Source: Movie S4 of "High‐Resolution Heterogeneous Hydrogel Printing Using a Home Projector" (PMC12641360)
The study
The authors use visible light from a home projector to crosslink PVA-SbQ, a photoreactive polymer, without photoinitiator. By giving different areas of one hydrogel different light exposure times, they make regions with different stiffness and swelling, and test uses including cell culture.

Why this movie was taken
It is part of the cell organization tests. A whole hydrogel was crosslinked for 3 min, then a triangular pattern was projected on it for further crosslinking; longer exposure is intended to give a stiffer gel. GFP-tagged NIH/3T3 mouse fibroblasts were seeded on the surface (50 000 cells per well). Green is GFP fluorescence, marking the cells. The movie looks like a screen recording of the microscope software's live view (FITC channel, 4X objective, 75 ms exposure), with controls and thumbnails around the image. The folder name on screen reads "triangle-day10", so probably day 10 of culture. The view shifts between the first and last frames. No time-lapse interval or scale bar is given.

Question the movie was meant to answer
How are the fibroblasts distributed over a hydrogel whose regions were crosslinked for different times?

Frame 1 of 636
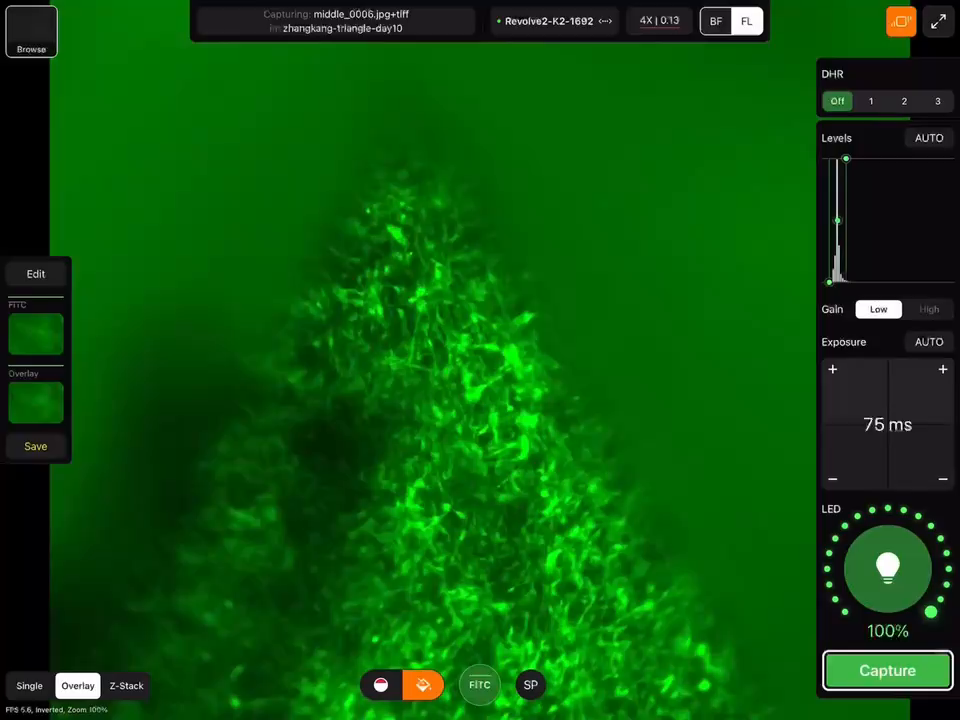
The fibroblasts have settled as a dense colony with a wedge-shaped outline, which probably follows the tip of the projected triangle, where the PVA-SbQ received extra crosslinking. NIH/3T3 cells need anchorage: integrins bind adhesive proteins, here presumably adsorbed from serum or secreted by the cells, and actomyosin pulls on those contacts. In other work, stiffer substrates resist that pull, so 3T3 cells spread to larger areas and stay less rounded [PMC6369430], and fibroblasts sometimes migrate toward the stiffer side. A less crosslinked PVA network swells more and usually offers weaker anchorage. The experiment asks whether exposure time alone can set where cells live.

At what is probably day 10, GFP reveals many elongated, branched cells crowded inside the wedge, so they are attached and spread rather than rounded. Beyond its edges I can resolve almost no cells, only diffuse signal, which could be gel or medium fluorescence or cells out of focus on a surface at another height. Within the wedge, one flank is dim and blurred around a dark patch. That patch is only about a third as bright as the cell-free gel, so missing cells alone cannot explain it; something there probably blocks light or lacks the diffuse signal. One frame cannot separate selective attachment, migration, better growth or cell loss outside, and stiffness itself is not measured here.

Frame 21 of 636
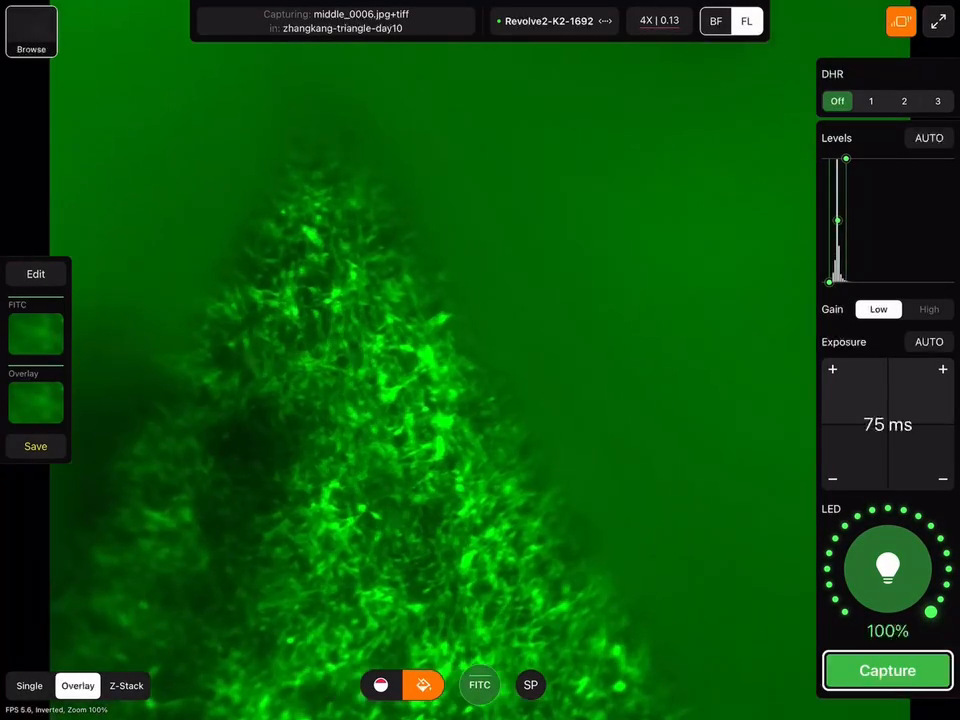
The fibroblast colony itself does not visibly reorganise here. Every recognisable cell cluster keeps its neighbours while the whole wedge slides together in the second half of the interval, so the stage moved rather than the cells. 3T3 cells crawl individually at roughly tens of micrometres per hour, and a live-view recording is probably too short to catch that.

Before the slide, while the view rests, fine, spindle-shaped fibroblasts become clearer in a gap between the bright clusters, and cells on the dim flank become somewhat easier to make out. Those areas therefore hold attached cells rather than bare gel. Detail improves in every part of the wedge at once, and no region blurs as another sharpens, so this does not show that the gap or the dim flank lies at a different height; a slight focus change or simply a cleaner image at rest would do the same. The dark patch persists, still far dimmer than gel without cells.

The shift also exposes more gel beyond the opposite flank, where I still resolve no cells, consistent with confinement to the wedge, although that surface may lie out of focus.

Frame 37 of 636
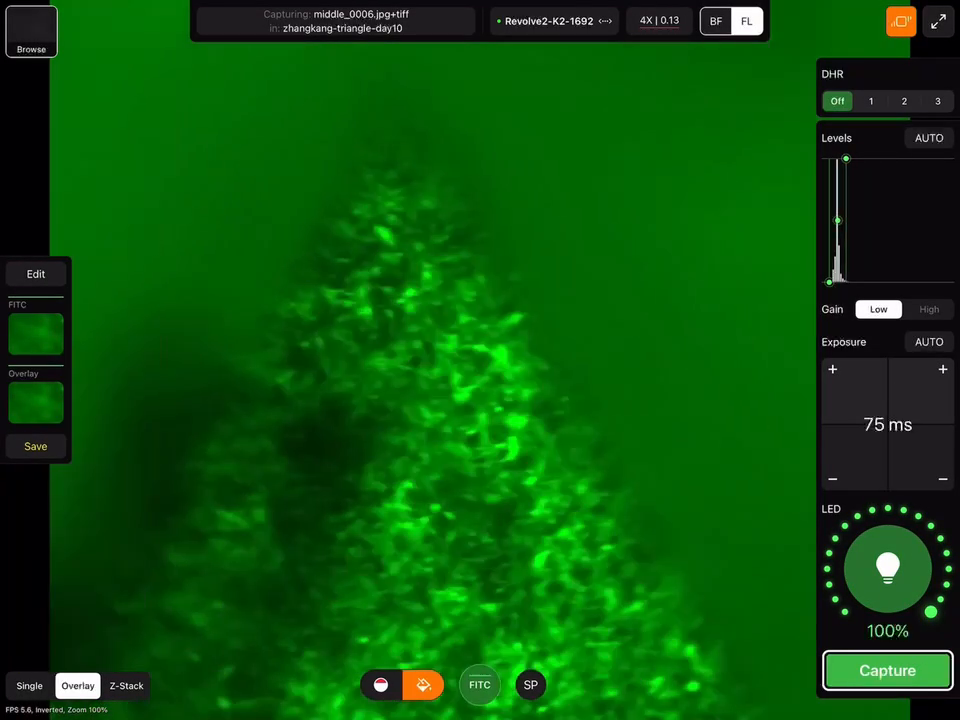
The fibroblasts hold their arrangement again: the whole colony is carried one way and then back faster, with the same bright clusters keeping the same neighbours. Cells in the current frame look drawn out in the direction of travel, but this is motion blur, not fibroblasts turning to align. Just before the return, many slender spindle cells are visible between the clusters, some lying side by side, so much of the wedge is a near-continuous layer of attached cells. Contact guidance between neighbours may produce that local alignment.

The dark patch travels with the colony, so it belongs to the sample and is not uneven illumination. Cells lie on both sides of it, and it is much darker than gel without cells, so a sparse area alone does not fit; a fold, bubble or debris that blocks light, or a spot where the fluorescent background is missing, is likelier. The return also reveals a dark band outside the dim flank, with no resolvable cells. It may have the same cause, or could mark a step where differently crosslinked PVA swells unequally, but fluorescence alone cannot show that.

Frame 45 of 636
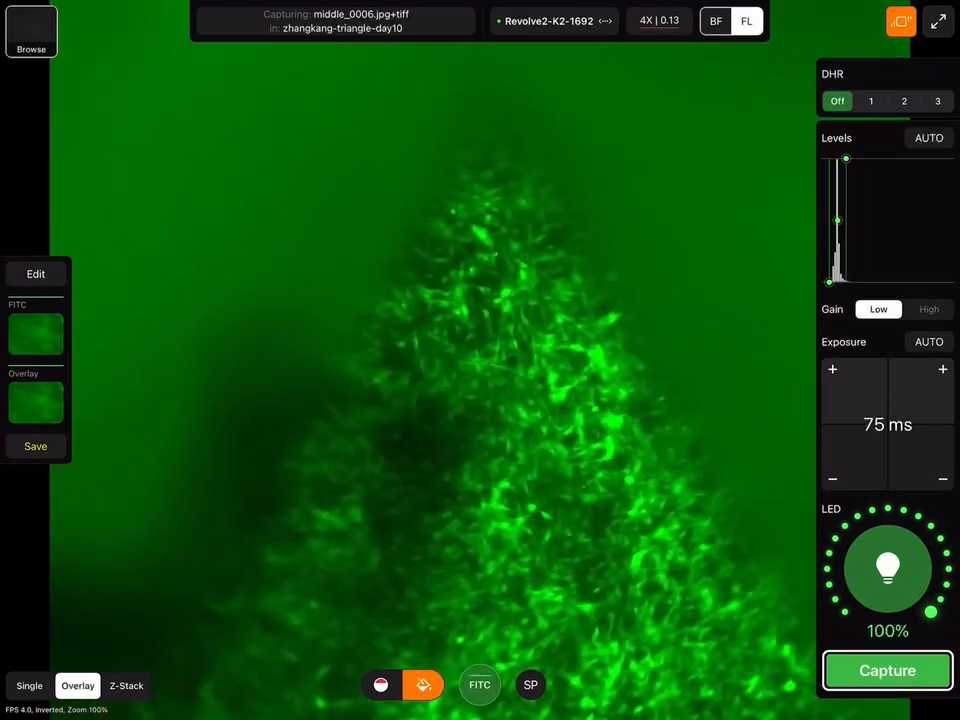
The fibroblasts keep their positions relative to one another, and the sharper view as the stage slows supports the earlier reading that their drawn-out look was motion blur. The same clusters now resolve into slender spindles and branched cells pointing in several directions, even though the colony is still being carried sideways. Near the tip, many run roughly along the wedge's long axis, across the direction of travel, but no single orientation spans the colony. The triangle therefore seems to set where cells live more than which way they point; a region much wider than a cell probably leaves orientation largely to neighbours and local relief.

Both flanks of the colony fit in view and converge on a narrow tip, strengthening the match to the projected pattern. The dark band follows the outside of the dim flank, with brighter, cell-free background beyond it, and a fainter dim rim surrounds the tip. Because the band is much darker than that background, it is more than an absence of cells: a fold, debris or thinner gel would fit, and a swelling step at the exposure boundary or out-of-focus light may contribute.

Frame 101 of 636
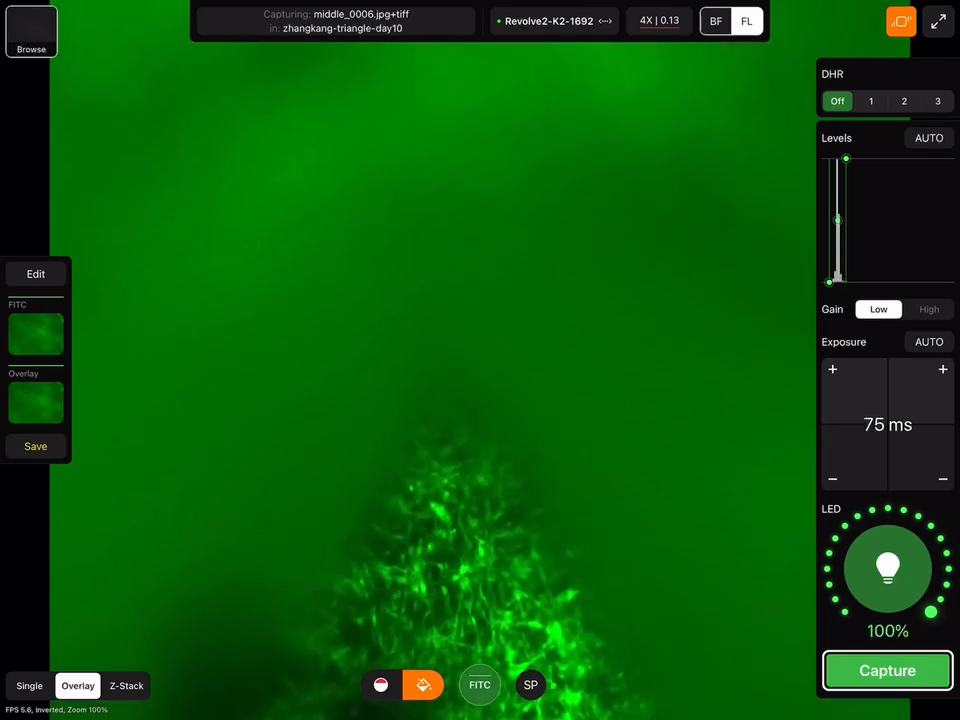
The fibroblasts keep the same neighbours throughout, and the stage, after drifting sideways and back, now carries the view past the colony's tip onto gel where I can resolve no cells. At the tip, bright spindles give way to a few blurred ones and then none, within a short distance. If this edge is the exposure boundary, the colony has probably stayed close to it even after about ten days, when 3T3 cells would normally have had time to divide and crawl outward. That would fit poor anchorage on the softer, more swollen PVA, though it does not separate weak attachment from later loss.

During a rest before the move, slender cells between the clusters and along the bright flank become clearer. The whole wedge gains detail together, so this fits a cleaner image at rest and does not by itself show cells at several heights. The extreme tip remains blurred even so, perhaps because the surface slopes there. Far beyond it, a broad, diffuse brighter zone appears; it could be gel or medium fluorescence, or cells well out of focus, so the outer gel cannot yet be called empty.

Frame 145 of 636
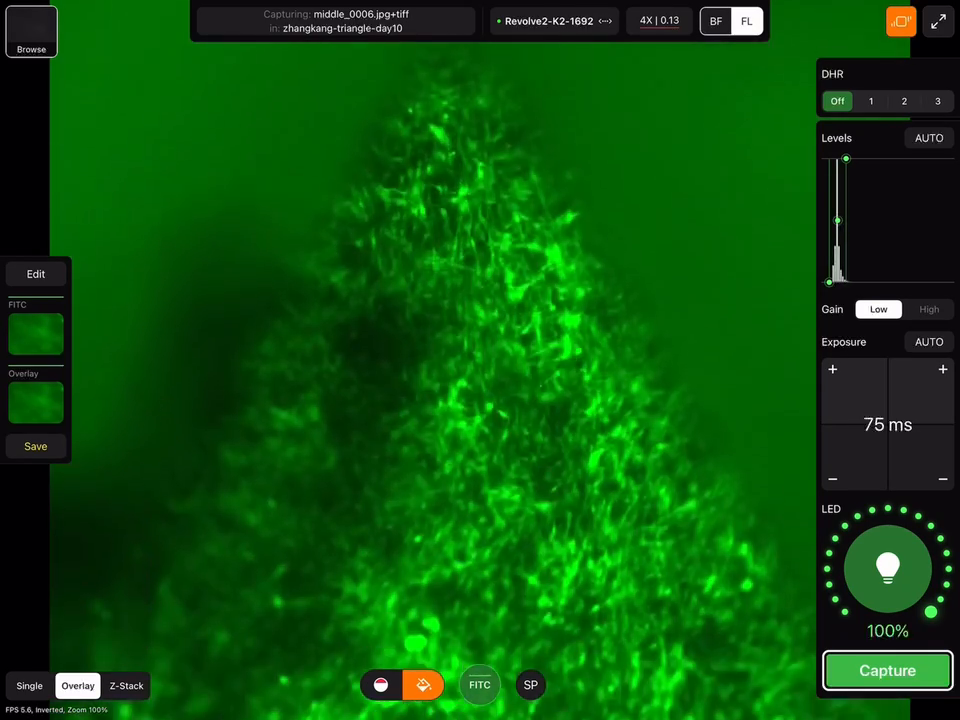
The fibroblasts occupy the body of the triangle as well as its tip. The stage briefly moves farther past the tip, then travels back into the wedge, where spread cells crowd its widening width and remain bounded by two fairly straight flanks. This is stronger evidence that the colony follows the projected shape. Such crowding probably reflects growth after attachment, although dense initial seeding could contribute.

A few rounded, very bright bodies now appear deep in the wedge, broader than the neighbouring spindle bodies. They came in with the view, so they did not form here. They may be small clumps where cell-cell adhesion and contraction outcompete grip on the gel, or rounded cells lying out of focus. GFP cannot tell dividing cells from detaching ones.

The diffuse zone beyond the tip comes fully into view at the far end of the travel. It is mottled and up to about 40% brighter than the gel next to the tip, and no single cell resolves in it. Cells far out of focus would look like this, so confinement is well supported beside the flanks but untested there. The broad dark band follows only the dim flank, with no matching one opposite, which argues against a simple swelling step and favours a fold, debris or uneven gel.

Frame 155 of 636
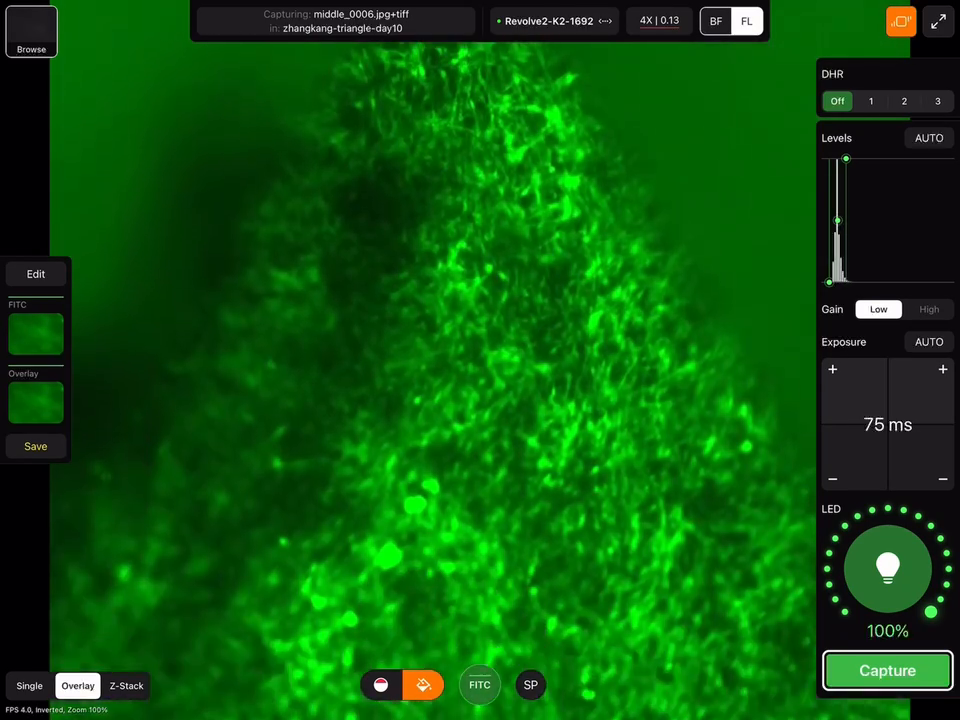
The fibroblasts keep their arrangement while the stage carries the view deeper into the triangle, where the colony spans most of the field and is still bounded by cell-free background beyond the bright flank. Occupation of the widening body further supports the match to the projected shape.

More very bright, rounded bodies enter with the view, forming a loose oblique row with fixed spacing. Several are much wider than a spindle cell, and the largest has a lobed outline, so small multicellular aggregates now seem likelier than single rounded or dividing cells, although saturated GFP signal may enlarge them. Cell-cell adhesion and actomyosin contraction could have gathered crowded cells into clumps, but NIH/3T3 cells are described as having minimal intercellular interactions [PMC8478414], and seeding clumps that never spread would look the same.

Around them, cells are blurred over a diffuse glow, suggesting layering or a height change. Cells on the dim flank brighten toward the wider part, so the dark patch is local rather than a property of that whole side. It is too dark to be only a sparse area.

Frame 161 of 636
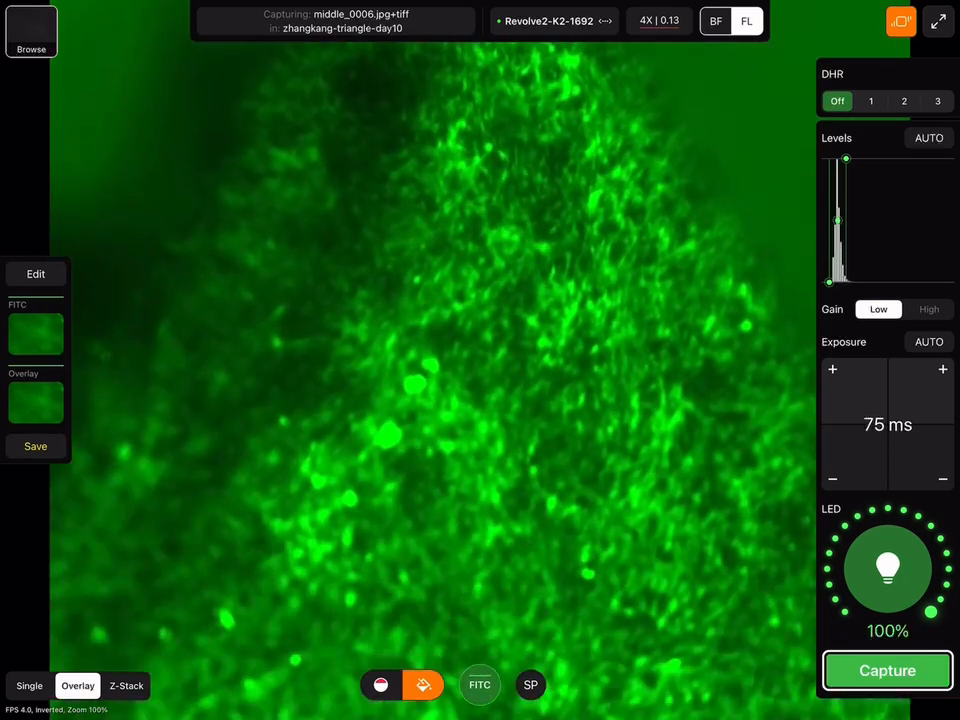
The fibroblasts again keep their arrangement while the stage carries the view farther into the triangle. The rounded bodies hold their spacing and outlines, so none is seen spreading, dividing or merging. Such stability fits settled aggregates, but this recording is probably too short to rule out slow remodelling.

The row of larger bodies runs roughly parallel to the dim flank, close to where the bright cell layer gives way to the darker strip. That position suggests local relief may matter: cells on a slope or fold could be gathered by contraction, or seeding clumps could have settled there. Smaller bright bodies also enter nearer the base and lie scattered within the colony, so clumping is not confined to this boundary.

Toward the base, attached cells form a nearly continuous layer that now reaches well across the dim side. This strengthens the view that the dark strip is a local feature inside occupied gel, although blur there still prevents comparing cell density between the two sides.

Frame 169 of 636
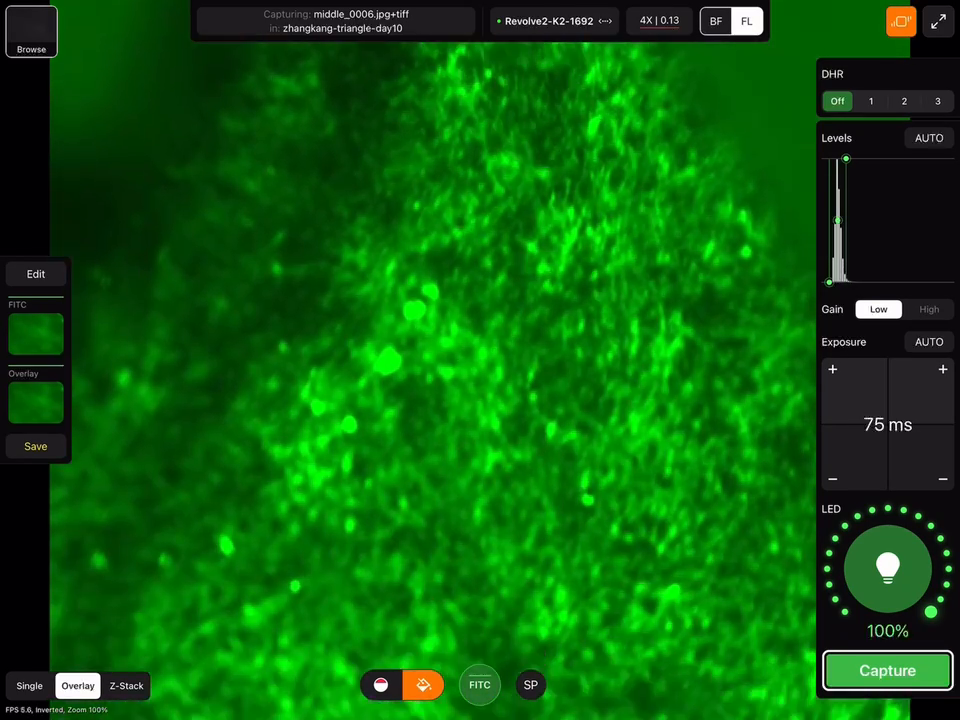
The fibroblasts keep the same neighbours while the stage moves a little deeper into the triangle, where newly exposed cells continue the near-continuous layer across most of its width. The base side shows no central gap, so the interior seems broadly occupied rather than colonised only along its edges. Cells at the far dim side remain faint, and density there is still uncertain.

The slender spindles are clearest when the stage is slowest and soften as it speeds up again, so that softening is motion blur rather than a change in the cells. The rounded bodies keep crisp outlines throughout, and the upper large one shows two lobes. Their saturated GFP signal makes edges look sharp even in motion, so crispness does not show that they stand above the spread layer. Their breadth and lobes still fit multicellular clumps, in which cells hold each other and only some grip the gel, but bright rounded cells lying together remain possible. None of the bodies visibly spreads or detaches.

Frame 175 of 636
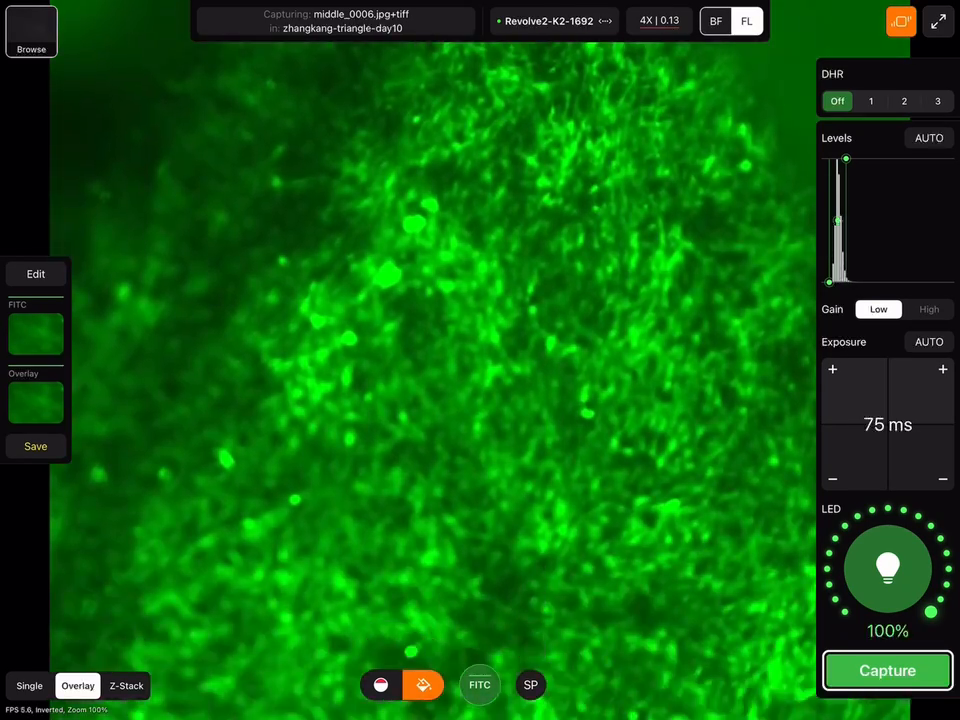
The fibroblasts keep the same neighbours as the stage carries the view farther toward the triangle's base, where the cell layer still spans most of the width. The spindles sharpen again as the travel slows, with branches pointing several ways instead of streaking along the stage path.

With the cells clearer, the layer looks like a mesh: spindles and branched cells surround small, dimmer pockets, including one beside the largest clump. Contractile cells pulling on one another could open such pockets and gather clumps, but uneven seeding or small dips in the gel would look similar. Toward the base, fibroblasts stay blurred while those near the bright flank are crisp, so the occupied surface probably slopes or undulates. No clump visibly changes.

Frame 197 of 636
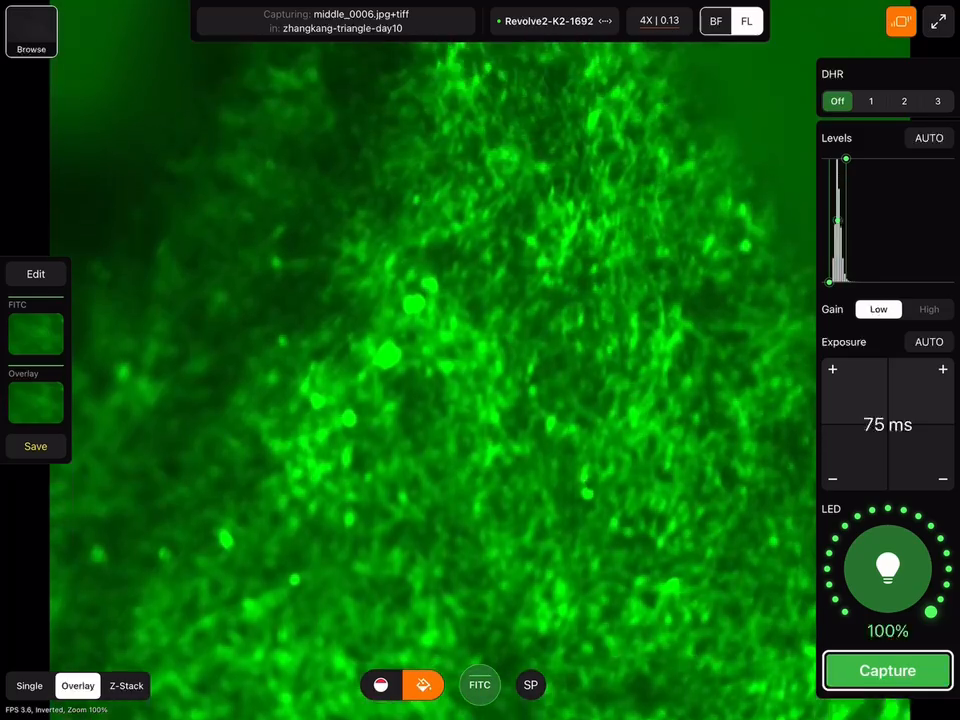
The fibroblasts stay fixed while the view rests for most of this interval, giving a cleaner test than earlier moving stretches: no spindle visibly crawls, and no clump spreads, merges or detaches. The whole layer then shifts together as the stage starts back toward the tip. The large clumps keep their spacing and outlines, as expected of settled aggregates over so short a time.

During the rest, many spindles between the clumps and the bright flank run roughly along the triangle's long axis, so that orientation is not just motion blur. The bias is moderate: between four and five tenths of the oriented signal lies within 30 degrees of the axis, against one third if directions were random. Toward the base, cells form a less ordered mesh, although poorer focus there may hide alignment. Crowded fibroblasts often align with neighbours, and a nearby edge can reinforce this; either could be acting here.

A small pair of closely placed bright bodies in the layer resembles daughter cells, but it stays unchanged, so division is not shown.

